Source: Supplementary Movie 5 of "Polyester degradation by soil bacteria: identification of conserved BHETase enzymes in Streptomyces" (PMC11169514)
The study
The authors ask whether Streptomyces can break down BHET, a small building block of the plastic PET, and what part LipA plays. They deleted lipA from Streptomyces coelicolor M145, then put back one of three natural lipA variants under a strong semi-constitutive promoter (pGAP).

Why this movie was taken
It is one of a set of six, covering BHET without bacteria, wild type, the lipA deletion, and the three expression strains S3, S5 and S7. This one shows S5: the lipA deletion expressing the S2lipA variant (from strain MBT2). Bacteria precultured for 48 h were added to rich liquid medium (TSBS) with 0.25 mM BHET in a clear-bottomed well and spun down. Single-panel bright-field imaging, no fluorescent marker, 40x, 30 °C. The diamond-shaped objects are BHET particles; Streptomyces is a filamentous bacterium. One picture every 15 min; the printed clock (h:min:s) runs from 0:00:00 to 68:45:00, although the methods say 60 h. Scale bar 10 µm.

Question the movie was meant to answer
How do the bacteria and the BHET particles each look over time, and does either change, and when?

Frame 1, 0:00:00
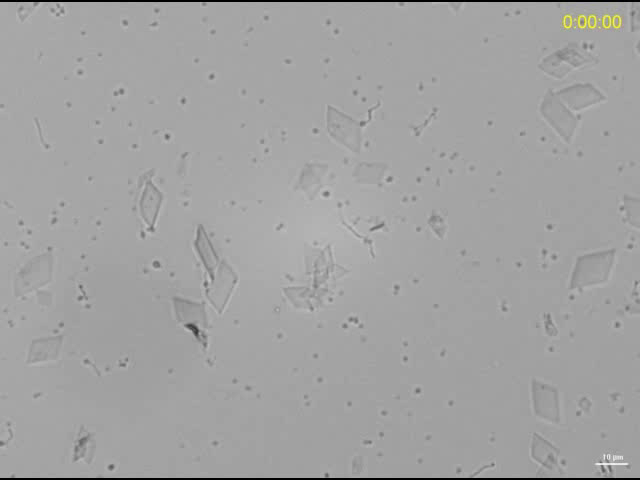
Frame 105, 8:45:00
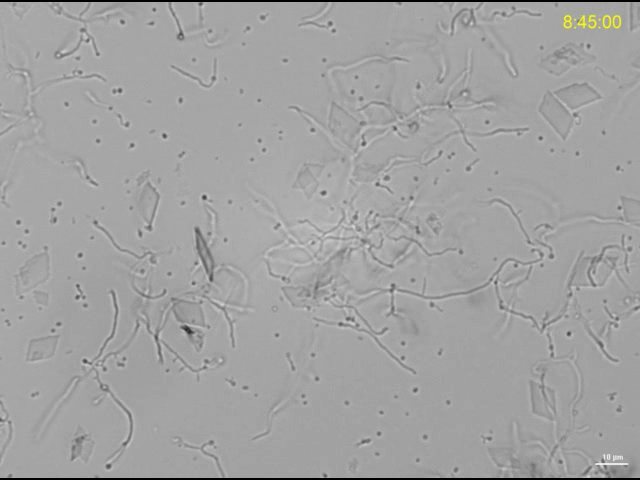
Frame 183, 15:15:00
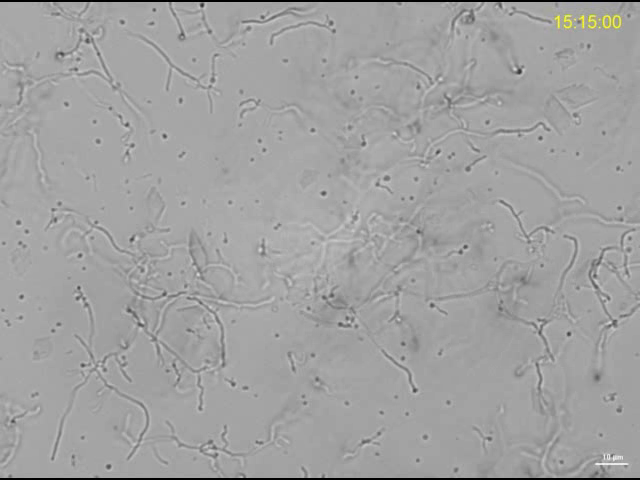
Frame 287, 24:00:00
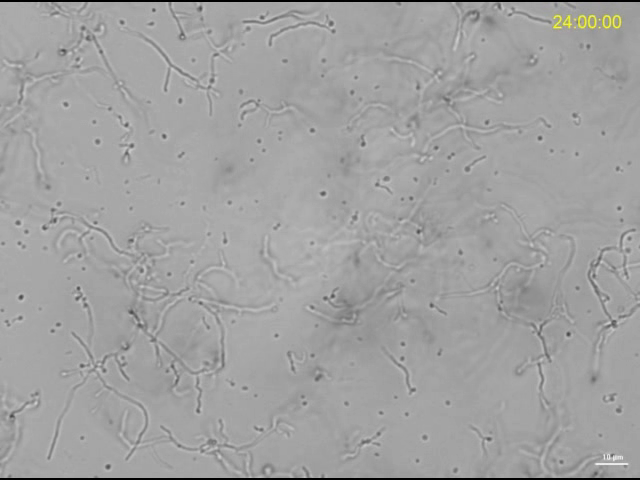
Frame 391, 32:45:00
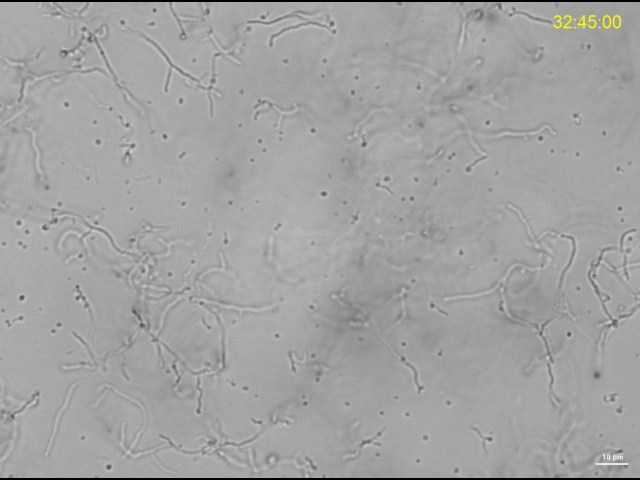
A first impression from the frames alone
Solid BHET collapses within a few hours, just as in-plane tip growth stops. Seen: during the fastest tip growth (5-9 h) most plates keep their outlines. They thin from about 11-12 h, when followed tips have slowed, and none is recognisable by about 19 h. A long quiet phase followed by loss across the field does not match tip growth in this plane. Known: an enzyme acting on dissolved BHET leaves the solid unchanged until hydrolysis outpaces resupply from it, and a secreted enzyme can keep working after growth stops. Inference: S2lipA may have passed such a threshold. Alternatively, entry into stationary phase may release or activate esterases, change pH, or free intracellular enzyme. The lipA-deletion well also loses its plates, later, so a growth-phase-linked activity independent of lipA is a real possibility. Overlying mycelium probably kept growing, so the link with growth arrest holds only for this plane.

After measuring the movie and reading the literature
Crystals erode gradually, without a clear trigger
Large BHET crystals do vanish late, at about 13-19 hours in this movie, but at least one small crystal in each of two strains was already shrinking while the bacteria were still growing fast, and growth slowed rather than stopped, so no sudden trigger is needed.

When bacteria dissolve a solid, what is left records all the activity so far. A delay between growth and loss is therefore expected; the question is whether this movie shows more than that. Cause and mechanism cannot be tested here: there is no chemistry, pH, enzyme assay or plate thickness, and one field per strain.

The late loss is real. Three of three large uncovered S5 plates with usable traces keep most of their area to about 11-12 h and are gone by 17-20 h. The image is steady, and without bacteria plates persist for 68 h.

The two features that made it striking do not hold. First, the quiet phase is not field-wide. A small S5 plate is clearly below control measuring error from about 9-10 h, half gone at 12 h and gone at 15 h. A small S7 plate is down to 13% at 9 h, during fastest growth. These are two plates, one in each of two strains. Second, growth slows but does not stop: new in-focus hyphal length peaks at 10 h and runs at about 30-60% of peak at 11-16 h. Tips were not tracked singly.

The simplest reading is gradual erosion by an activity that accumulates with the bacteria (about 60%). The small S5 plate follows the time integral of hyphal length (r2 0.96), but one plate against three monotonic curves discriminates weakly.

Several measurements go against it. Loss time rises with plate area in five S5 plates, but one S7 plate breaks the order and three of three lipA-deletion plates reverse it. The small S7 plate was already at 70% at 4 h, when few new hyphae existed. No control plate that small was usable, so spontaneous dissolution of the tiniest plates is not ruled out. Large plates fall steeply after 15 h, so a late release of activity or a solubility effect remains possible.

The lipA-deletion field also loses its plates, at 23-25 h (3 plates). It grew 4-6 h later and made about a third of the in-focus hyphae of S5, so slower growth could explain part of the delay.

The paper already reports little early change, then roughening and loss at 15-20 h, and shows it in Fig. 5. It gives no areas or growth comparison that I found. Solid persisting at a stated 0.25 mM is odd, since another group used up to 7.6 mM in solution experiments at 40 °C; concentration or particle purity may need checking (inference).

Overall: mostly in the source paper, ordinary, low interest.

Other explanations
(a) Late growth-phase release or activation of an esterase, lysis or pH shift (about 20%): for, large plates fall steeply after 15 h, and loss occurs without lipA; Streptomyces lipase can peak in stationary phase (PMC12122756). Against, As and d158 shrink before growth slows fully. A late contribution is not excluded.
(b) Solubility threshold (about 15%): for, large plates look almost unchanged to 11-13 h, and the smallest plates may simply redissolve early as the liquid falls below saturation. Against, As is well under way before the large plates move. Not testable without dissolved BHET. If solid and liquid are in equilibrium, consumption should draw on the solid at once (inference).
(c) Focus or burial (about 5% as main cause): hides some plates, but uncovered ones shrink and roughen beside sharp dots.
(d) Displacement: seen in a few tilting plates, not in A2, As, D1 or D2.
Side result: lipA-deletion half-loss is 23-25 h in 3 plates against 14-18 h in four S5 plates larger than As. Its growth is later by 4-6 h (hyphal half-time 13.9 against 9.9 h; image-change peak 14.5 against 8.5 h) and its summed new hyphal length is about a third of S5's. Slower, sparser growth could therefore account for part of the delay; one field per strain, so it is a caution only.

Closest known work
Nearest: PMC11169514 (source, opened): same movie, late roughening and loss at 15-20 h. Left over here: small-plate erosion during fast growth (2 plates), the absence of growth arrest, and the slower growth of the deletion field. PMC12122756 (passages opened): S. gobitricini lipase rises after 48 h and peaks at 84 h in stationary phase; different species and enzyme, no BHET solid. PMC10116592 (passages opened): cutinase with BHET, calls it poorly soluble yet uses up to 7.6 mM at 313 K; no crystals imaged. PMC8982334 (passages opened): pH-dye kinetics of BHET hydrolysis, no solid. PMC11485624 (abstract opening only): Streptomyces PET hydrolase on BHET.

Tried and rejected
Local-contrast coverage and image change as growth measures: mix plates with hyphae, used for timing only; in WT they show no clear growth peak and a jump at 17-18 h. First combined script returned nothing, rerun as checks. Hourly mask: control c5 flickers 0.97-0.5, c1 dips to 0.79 and c2 to 0.79; S7 d158 rises again after 11 h from an invading hypha; S7 e290 falls and recovers (0.66 to 0.91); lipA-deletion g445 drops at 6 h because its mask merged with a neighbour, so it is not counted, although it shrinks by eye. The half-hourly mask of a check was not run on the control. Square-root size fitted the biomass integral worse than area (0.90 against 0.96).

